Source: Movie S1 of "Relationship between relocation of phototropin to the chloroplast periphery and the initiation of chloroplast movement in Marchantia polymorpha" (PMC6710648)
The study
The authors compare cells of 0-day-old gemmae, taken straight from the gemma cup, with cells of 1-day-old gemmalings. They examine chloroplast behaviour under local blue light and where the blue-light receptor phototropin sits in the cell.

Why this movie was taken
It is one of six time-lapse recordings covering two ages and three light/temperature conditions. The file has no descriptive caption; from file order it is probably a 0-day-old gemma cell under weak blue light (1 W/m2, about 30 µmol photons/m2/s) at 22°C, but age and condition are not confirmed. The plant is probably wild-type male strain Tak-1. Single greyscale panel, transmitted light, with red-filtered observation light and no fluorescent marker; the gemma is held in hydrogel. The white circle marks the area irradiated by the blue microbeam. White scale bar probably 10 µm (as in the matching figure). 90 frames; frame interval not given, no clock printed.

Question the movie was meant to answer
Do chloroplasts change position relative to the blue-lit area, and if so, how?

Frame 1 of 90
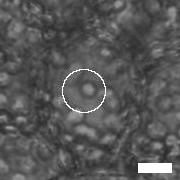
The subject is a living epidermal cell of a *Marchantia* gemma, with chloroplasts lining the thin cytoplasm around its vacuole. In *Marchantia*, phototropin occurs at the plasma membrane, in the cytosol and around the chloroplasts, and it senses the blue light that steers them (PMC9802274). In Arabidopsis, a fern and a moss, short actin filaments on the chloroplast do the moving; *Marchantia* chloroplast relocation in the cold also needs actin, but such short filaments were not detected there (PMC5045877). Weak light draws chloroplasts in (accumulation), improving light capture; strong light drives them out (avoidance), limiting photodamage. *Marchantia* has a single phototropin gene, so one receptor mediates both responses. The microbeam tests which way chloroplasts go when only part of the cell is lit; red observation light should barely excite phototropin, so it should not steer them itself.

At this starting point, most of the cell's recognisable chloroplasts probably lie outside the target. Pale rounded bodies a few micrometres across, seen by absorption and refraction, sit just beyond the circle and cluster below it. The roughly 13 µm target is mostly smooth, probably cytoplasm and vacuole, and holds one distinct body about 3 µm wide, perhaps a small chloroplast, though a nucleolus or oil droplet is possible. Accumulation would bring the outer bodies inward; avoidance would keep the target clear. A single frame shows no movement, and neighbouring cells outside the beam can serve as a reference for drift.

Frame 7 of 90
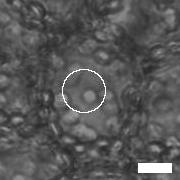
The cell has not yet begun a clear accumulation or avoidance response: no outer chloroplast has entered the target, the cluster below it stays in place, and the chloroplasts gain on average less than 0.1 µm. The round body inside the beam moves almost 2 µm toward that cluster, mostly in the first half of the interval, then slows. The surrounding tissue slides about half a micrometre in the same general direction, so the specimen is drifting under the fixed beam and accounts for part of this motion. The remaining micrometre or so may be real movement within the cytoplasm or a change of tilt or focus, but it does not carry the body out of the light.

As organelle edges sharpen, this body looks smoother and more evenly round than the mottled bodies below, but at about 3.3 µm across it is within their size range, so a chloroplast is at least as likely as a nucleolus or oil droplet. The lack of recruitment fits a delay while phototropin signalling reorganises the machinery that moves chloroplasts, as known in other plants, though the frames do not show when the beam was switched on.

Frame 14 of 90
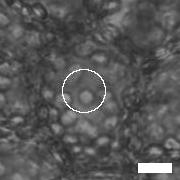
The cell is probably starting a weak accumulation response, with chloroplasts edging toward the lit area rather than away from it. Relative to the surrounding tissue, they gain about a quarter of a micrometre on average, and those below the target gain nearly twice that, against the specimen's slow drift. The body above the target comes about 1 µm closer to its centre. A pale body beside the target shifts inward from the opposite flank until it overlaps the rim, and the broad chloroplast below begins to move toward the light by roughly 0.7 µm. Approach from several sides is hard to explain by drift alone. Still, the steps are small, nothing from the cluster below enters, and one body next to it backs off slightly. A focus change also softens edges across the tissue, so some apparent movement and rounding may be optical.

If real, this slow creep fits phototropin signalling spreading beyond the beam and biasing chloroplast motility toward it, as proposed in other plants.

The round body inside slides about 1 µm sideways but stays smooth and lit; whether chloroplast, nucleolus or droplet, it shows no avoidance.

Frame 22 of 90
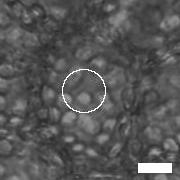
The cell's accumulation response continues: chloroplasts are closing in around the lit area, though few have entered it. Measured against the surrounding tissue, which drifts about a third of a micrometre, they gain almost 0.4 µm on average, from above and below alike, while organelles in neighbouring cells show almost no inward trend. The broad chloroplast below the target advances most, by roughly 1–1.5 µm against the drift, turning its long side so that its leading edge reaches the rim. Two bodies above come another 1 µm or so closer. A pale body on the flank opposite the one already overlapping the rim now appears just inside it, although poor contrast beside the circle makes this crossing tentative. Inward steps from several sides support directed movement over drift.

The response is not uniform: one chloroplast in the lower group advances by about half a micrometre, while others hold or back off slightly. Local differences in anchoring or in actin-based motility could explain this, but actin is not seen here. Outlines also sharpen in neighbouring cells, so those newly resolved organelles are probably a focus effect.

The round body stays lit after a shift under 1 µm; nothing indicates avoidance.

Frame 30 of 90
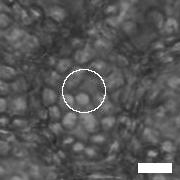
The cell's accumulation response now looks firmer: chloroplasts gain another 0.4 µm or so on average relative to the tissue, more than twice the inward trend of neighbouring cells, and the gain comes from above and below the target. The pale body on the flank moves farther into the lit area and nearly touches the round body, which supports the crossing called tentative at frame 22 on the other side only in that recruitment now reaches inside the beam. The broad chloroplast below presses up to the rim, gaining roughly another half to one micrometre against the drift. Bodies above the target each advance by up to about 0.8 µm, in small steps rather than a rush. Among the smaller chloroplasts below, one shifts a little over 1 µm sideways, mostly toward the axis of the target, while the large body nearest the rim on one side hardly moves.

Such slow, uneven approach fits phototropin biasing each chloroplast's motility while anchoring varies between them, though neither is visible here. The tissue as a whole still drifts by about 0.3 µm, which adds to the approach from above but opposes that from below. The dark-edged organelles in the tissue to one side blur mainly through focus.

The round body barely moves, and still nothing leaves the light.

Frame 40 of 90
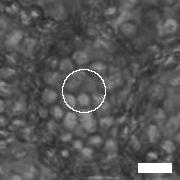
The cell continues its accumulation response at a slower pace, and it still draws in chloroplasts that lay well outside the beam: the average gain relative to the tissue falls to a little over 0.2 µm, with the group below gaining most. Below the target, a small body near the cell's lower edge glides about 1 µm toward the axis of the target and becomes distinct. Another on the opposite side comes about 1 µm closer, and two between them gain around 0.7 µm. Organelles in neighbouring cells show almost no inward trend and the tissue drifts only about 0.2 µm, so drift cannot explain this convergence. Inside the beam, the edge of a faint, broad, mottled body has begun to spread in from the upper rim, perhaps a chloroplast lying out of focus.

Reaction at this distance supports a signal that travels beyond the lit membrane, probably from phototropin, whose carrier remains unidentified in plants. The two large bodies at the lower rim barely move, perhaps because of anchoring or crowding.

The round body stays lit at an unchanged width of about 3.3 µm, close to that of the chloroplasts around it, so it is probably one of them.

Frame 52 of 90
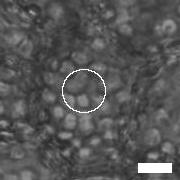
The cell's accumulation response has slowed almost to a stop: the chloroplasts gain less than 0.1 µm on average relative to the tissue and mostly hold their places. The round body and both flank bodies inside the target move by about 0.3 µm or less, with no sign of avoidance. The exception lies in the target's upper part, where the faint, mottled body that was edging in from the rim now occupies much of the space above the flank body. It is probably a chloroplast sliding in at a different depth, although a focus change could also reveal it. One chloroplast just above the rim comes about 0.6 µm closer, and two below gain roughly half a micrometre, but the large pair at the lower rim drops back slightly.

In the lower group, a small body slides toward the target's axis without getting nearer its centre, and a neighbour beside it fades or backs off, though focus blurs these identities. A body farther above also shifts sideways, but tissue on that side shifts similarly, so drift probably explains it.

Phototropin signalling balanced by anchoring or crowding could give such a pause once the nearest places are taken; a fading signal is also possible.

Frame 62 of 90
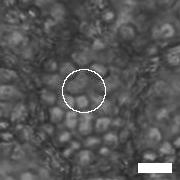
The cell's accumulation response stays on a plateau: the lit area keeps its chloroplasts, including the faint body in its upper part, and recruits no further ones. The round body and both flank bodies again move by only about 0.3 µm or less, and those above the target hold nearly still, so there is still no sign of avoidance. The surrounding tissue meanwhile slides about 0.4 µm, so these chloroplasts keep their place under the beam slightly better than the tissue around them does.

The lower group rearranges rather than advances. One chloroplast near the rim slides almost 1 µm toward the target's axis, and a smaller one farther down moves in the same direction as it becomes distinct. Others back off by about 0.8 µm, and the lowest recedes by a little over 1 µm, mainly late in the interval. Because the tissue also shifts and lower outlines sharpen with focus, the smaller steps may be partly optical.

This mixture fits chloroplasts jostling around positions already gained, probably limited by crowding or anchoring, with the directional cue no longer producing net approach.

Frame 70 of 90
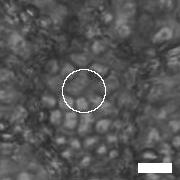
The cell's accumulation response remains on its plateau: the lit area keeps its chloroplasts without gaining any. The round body and both flank bodies stay inside the target, all slipping by less than half a micrometre, and the large pair at the lower rim holds its place, so there is neither recruitment nor avoidance.

The lower group loosens instead of converging. One chloroplast recedes by about 1.5 µm, gradually, and the lowest by about 1 µm as its outline shrinks, probably because it tilts or leaves focus. A neighbour gains about half a micrometre, and a small rounded body becomes distinct at the group's edge late in the interval, more likely coming into focus than arriving from elsewhere.

A chloroplast above the target comes about 0.8 µm closer, but one much farther above shifts almost equally in the same direction, so slight specimen drift could explain that step and part of the retreat below. The uneven remainder fits local, actin-based jostling, with any phototropin cue too weak to overcome anchoring or crowding.

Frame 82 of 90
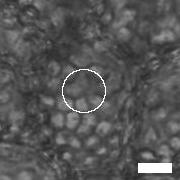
The cell's chloroplasts remain on their plateau, with neither accumulation nor avoidance: the round body and the two flank bodies stay within or across the lower edge of the lit area, and none from the group below enters. Among the larger chloroplasts just below, one at the side slides about 1 µm toward the target's axis but no nearer its centre, its neighbour gains barely half a micrometre, and another recedes by about 0.7 µm.

Farther down, the small chloroplasts mostly keep their spacing; the lowest shifts sideways by about 1 µm. This fits individual chloroplasts being held by anchoring or crowding, with only local, probably actin-based jostling left, although a faded phototropin signal would look similar.

The small body that became distinct by frame 70 blurs again almost in place, supporting a focus effect over arrival. The round body keeps the size and mottling of its neighbours, so it is now more likely a chloroplast than a nucleolus or droplet, and its staying put argues against avoidance.

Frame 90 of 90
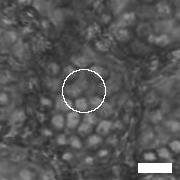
The cell ends the recording on the same plateau: no further chloroplast joins the lit area and none leaves it. The round body and both flank bodies shift by about 0.3 µm or less, the faint mottled body still occupies part of the target's upper half, and the larger chloroplasts below the rim hold their row. Farther down, two small chloroplasts slide about 0.7 µm away from the target's axis, as does one beside its lower flank. In the unlit neighbouring cell, chloroplasts shift by up to 1 µm, partly through a focus change, so steps of this size need no blue-light cue.

Over the whole movie, the cell never cleared the target. Its chloroplasts instead converged on it between about frames 7 and 40, by a little over 1 µm on average after allowing for tissue drift and by about 3 µm for the most mobile, and then kept what they had gained. This is a modest accumulation response, not avoidance. Phototropin signalling probably gave the directional bias, and anchoring, crowding or a balance of opposing pulls probably set the limit; the frames cannot separate these causes.

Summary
In plants, phototropin senses blue light and steers chloroplasts along the cell membrane by an actin-dependent mechanism; weak light usually attracts them and strong light repels them. At frame 1 the lit area held one distinct round body, about 3 µm wide and probably a chloroplast. Nothing approached clearly until frame 7. Between frames 7 and 40, chloroplasts closed in from above, below and the sides, by about 1.2 µm on average relative to the surrounding tissue, most strongly at frames 14–30. The most mobile, a broad chloroplast below and a body above, came about 3 µm closer to the centre; the broad one reached the lower rim, and a flank body came to lie beside the round one. A faint mottled body, probably an out-of-focus chloroplast, spread into the target's upper part from about frame 30 to 52. From frame 52 net approach was nil: chloroplasts inside stayed, and those below jostled and spread out.

The whole specimen also slid about 3 µm under the fixed beam during the movie. This accounts for much of the round body's shift of nearly 5 µm and adds to the approach from above, but it opposes the approach from below. No time per frame is given. The same laboratory later took one image per minute for 90 minutes in such tests (PMC9802274); if that holds here, the gathering took about half an hour at roughly 0.04 µm per minute on average.

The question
The movie answers it: chloroplasts moved toward the blue-lit area, modestly, and did not avoid it. Frames 7–40 carry the evidence. With tissue drift removed, the point on which the cell's chloroplasts converge coincides with the beam's centre to within a micrometre or two, while organelles in neighbouring cells show only a small inward trend. In two companion recordings the same comparison shows chloroplasts leaving the beam, and in three others, of cells at the plant's margin, little net movement. The response is limited: the lower group stays outside, and frames 52–90 only hold the gain. Focus changes, unknown beam timing and the lack of an unlit control for this cell remain. Age is unconfirmed. In 0-day-old gemma cells phototropin lies at the plasma membrane and in the cytosol, and relocation was reported to occur as more of it associates with the chloroplast periphery (PMC9802274), so a clear response might fit a gemmaling better than a dormant gemma.

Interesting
1. By frames 70–90, chloroplasts below the target form spaced rows. Anchoring or mutual exclusion could set their spacing. Confidence is low to moderate, because focus also reveals more of them. Tracking chlorophyll fluorescence in z-stacks, with and without an actin inhibitor, would test this.

2. Tissue on all sides slides the same way, by about 3 µm, while most chloroplasts below the target shift much less over the movie because their movement toward the light works against the slide. The slide could be the gemma settling in the hydrogel or swelling as it takes up water; the lower tissue moves somewhat less, so slight deformation is possible. Marking cell walls and repeating without blue light would separate these.

3. The broad chloroplast just below the rim lies across the cell at frame 7, turns and shortens by frame 30, looks elongated at frame 70 and nearly two-part at frame 90. It could be dividing, but tilt or two overlapping chloroplasts are likelier. Confidence is low. Three-dimensional chlorophyll imaging with an FtsZ division-ring marker would decide.

